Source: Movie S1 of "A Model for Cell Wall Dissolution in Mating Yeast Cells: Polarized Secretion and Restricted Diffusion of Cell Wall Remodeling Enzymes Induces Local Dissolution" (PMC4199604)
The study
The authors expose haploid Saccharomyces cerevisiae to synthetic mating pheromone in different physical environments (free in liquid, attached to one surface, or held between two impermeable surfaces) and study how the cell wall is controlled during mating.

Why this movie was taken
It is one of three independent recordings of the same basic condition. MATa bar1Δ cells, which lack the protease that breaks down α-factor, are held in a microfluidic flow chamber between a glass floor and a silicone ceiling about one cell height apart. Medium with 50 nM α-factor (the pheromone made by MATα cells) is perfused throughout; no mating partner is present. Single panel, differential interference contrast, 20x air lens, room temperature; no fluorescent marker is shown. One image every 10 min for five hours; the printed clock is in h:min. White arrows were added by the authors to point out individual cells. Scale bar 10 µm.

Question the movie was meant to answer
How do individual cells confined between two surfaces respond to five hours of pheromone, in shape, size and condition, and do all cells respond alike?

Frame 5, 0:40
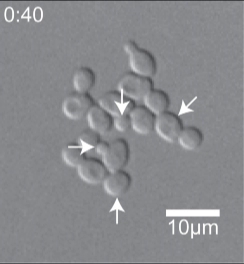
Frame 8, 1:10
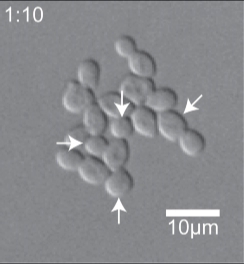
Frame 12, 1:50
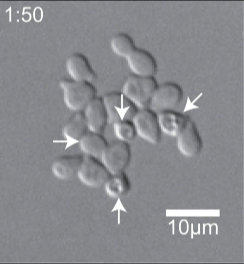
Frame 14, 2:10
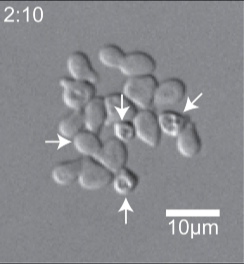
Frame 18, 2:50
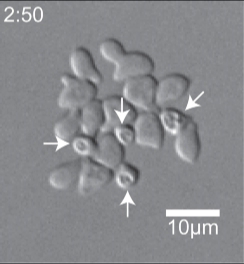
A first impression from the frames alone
Two cells shrink and turn refractile in one frame, then refill. In the frames, both cells are smooth and full at 1:20, small, sharply outlined and high in contrast at 1:30, and full again at 1:40. At 1:30 they resemble the arrowed cells that die, but they recover. The pointed cell also looks smaller, which a vacuole change alone would not explain well. Inference: a partial, reversible loss of turgor or cytoplasm, with wall and membrane resealing within about 10 min. Lysis may then be the failed end of a common leak-and-repair process, so counting corpses would underestimate wall failure. Both cells touch cells that fail within one or two frames of this moment, so a shared local trigger is possible. A focus or flow disturbance should have affected more cells, but one 10-min sample cannot exclude it.

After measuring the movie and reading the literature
Some pheromone-treated yeast cells collapse, then recover
Two yeast cells held in mating pheromone briefly looked smaller and glossy, like dying neighbours, then filled out and kept growing; whether they leaked and resealed is untested.

The tests that would show leakage and resealing (volume stacks, a cytosolic marker, dye entry, a pheromone-free time-lapse) are not in these files. What follows is a confirmed appearance with an inferred cause.

Mating yeast must thin their walls without bursting. Here MATa cells held between two surfaces receive pheromone without a partner, and the authors arrow four cells that burst. The first reader noticed two unarrowed cells that look as if they are bursting at 1:30 and then recover.

The pixels support this for 2 of about 18 cells. The pointed cell narrows from 21.0 to 17.8 px and the lower middle cell from 22.0 to 19.8 px, while both rims strengthen to the level of corpses. Two measured neighbours gain no contrast, although one narrows on the same imperfect width measure. Nothing changes in the whole frame at 1:30, and the authors' 90 min panel in Fig 3C shows the same two cells, unmarked. Recovery takes up to about 30 min in the pointed cell, not 10. Both cells then grow for hours.

The contrast change recurs. In Movie S3 one cell flashes at 1:30 (spread 13 to 29 to 9) and resumes its projection. In Movie S2 one cell does so less sharply at 1:30, and two show only an internal ring at 2:00, which may be vacuoles. Narrowing could not be shown in either movie. The sorbitol movie is too coarse to judge.

The best reading is a short, survivable loss of turgor or volume at the time when deaths begin, near 80 min. A resealed breach is the most likely cause, at about even odds. Water loss without a hole, a vacuole change or a tilt in the chamber remain possible. A trigger from a dying neighbour is mostly unsupported: in one of four cells the touching cell died first, and in three it died afterwards.

The source text I read counts lysed cells and does not describe recovery. It argues that sorbitol-protected survivors may carry small holes and that a cell opening its wall without a partner will die. The nearest published result, a 2025 preprint (PMC12363806), describes fig2 mutant mating pairs that shrink and re-swell, with partial cytoplasm loss proposed. What is left as new is a similar appearance in partnerless cells: three clear and one probable, against twelve deaths in three movies. That is enough to justify fast imaging with cytosolic GFP and a dye, but not to say that such recovery is common.

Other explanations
(1) Water or ion loss without a wall hole: about 20%. For: recovering glossy cells look like hyperosmotic shrinkage; four clear or probable events in three recordings all fall at 1:30. Against: the 2 measured neighbours in the same medium do not change. UNTESTED.
(2) Vacuole change without volume change: about 17%. For: a ring is visible inside the named cells, and in S2 two cells at 2:00 show a ring with an unchanged outline. Against: both rims strengthen and the outline narrows in the two S1 cells.
(3) Tilt, lift or squeeze between the surfaces: about 12%. For: single focal plane. Against: neighbours keep contrast; recurs in S2 and S3.
(4) Video or display artefact: under 1%.
SHARED LOCAL TRIGGER from a dying neighbour: mostly not supported, on 4 cells. FOR: the lower middle cell collapses 10 min after the bottom cell it touches. AGAINST: the touching arrowed cells die after the event for the pointed cell (1:40 and 1:50), the S3 cell (about 2:00) and the S2 left-centre cell (1:50). Time since pheromone addition fits better.

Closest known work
PMC12363806 (Curtis and Lew, 2025 preprint; opened at matching passages) is the nearest. SAME: budding yeast mating response, bright-field, some cells shrink and re-swell, read as partial cytoplasm loss through transient wall gaps, with irreversible lysis as another outcome. DIFFERS: fig2 mutant pairs in transient fusion with a partner. LEFT AS NEW: a similar appearance in MATa bar1 cells given synthetic pheromone with no partner (2 clear cells in S1, 1 in S3, 1 probable in S2).
PMC4199604 (source, opened): irreversible deaths, recovery not described in what I read.
Search openings only, not opened: PMC12975127 (membrane repair proteins in yeast), PMC6010521 (FIG1-dependent death), PMC2868043 (Prm1 in fusion). Older work on calcium-dependent repair in prm1 pairs and on pheromone-induced death is recalled, not found or opened.

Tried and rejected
Whole-frame focus or brightness jump, repeated frame: none at 1:30. Compression artefact: excluded by Fig 3C. Blind one-frame contrast detector: finds the named cells and cells in S2 and S3, but 47 to 283 hits per movie are mostly motion, noise or arrows, so it gives no rate; it did not flag the S4 pointed cell. Width: fails in one crowded S1 control and in S3, where it jumps between rims. S2 top cell at 2:00, which dies at 2:50: s.d. 12.2 -> 26.1 -> 13.2, but it reads 30.2 at 1:30 from hand placement and its outline does not shrink, so ring only. S2 bulb cell: s.d. 12.7 -> 38.7 -> 25.9 -> 16.4, outline unchanged, ring only. S4 sorbitol: a pointed cell brightens at 1:40 (s.d. 20.1 -> 40.9 -> 36.2 -> 28.7) and fades; too coarse to prove shrinkage, and if it is the same event it would weaken a purely osmotic-burst reading, though the authors note cells adapt to sorbitol.

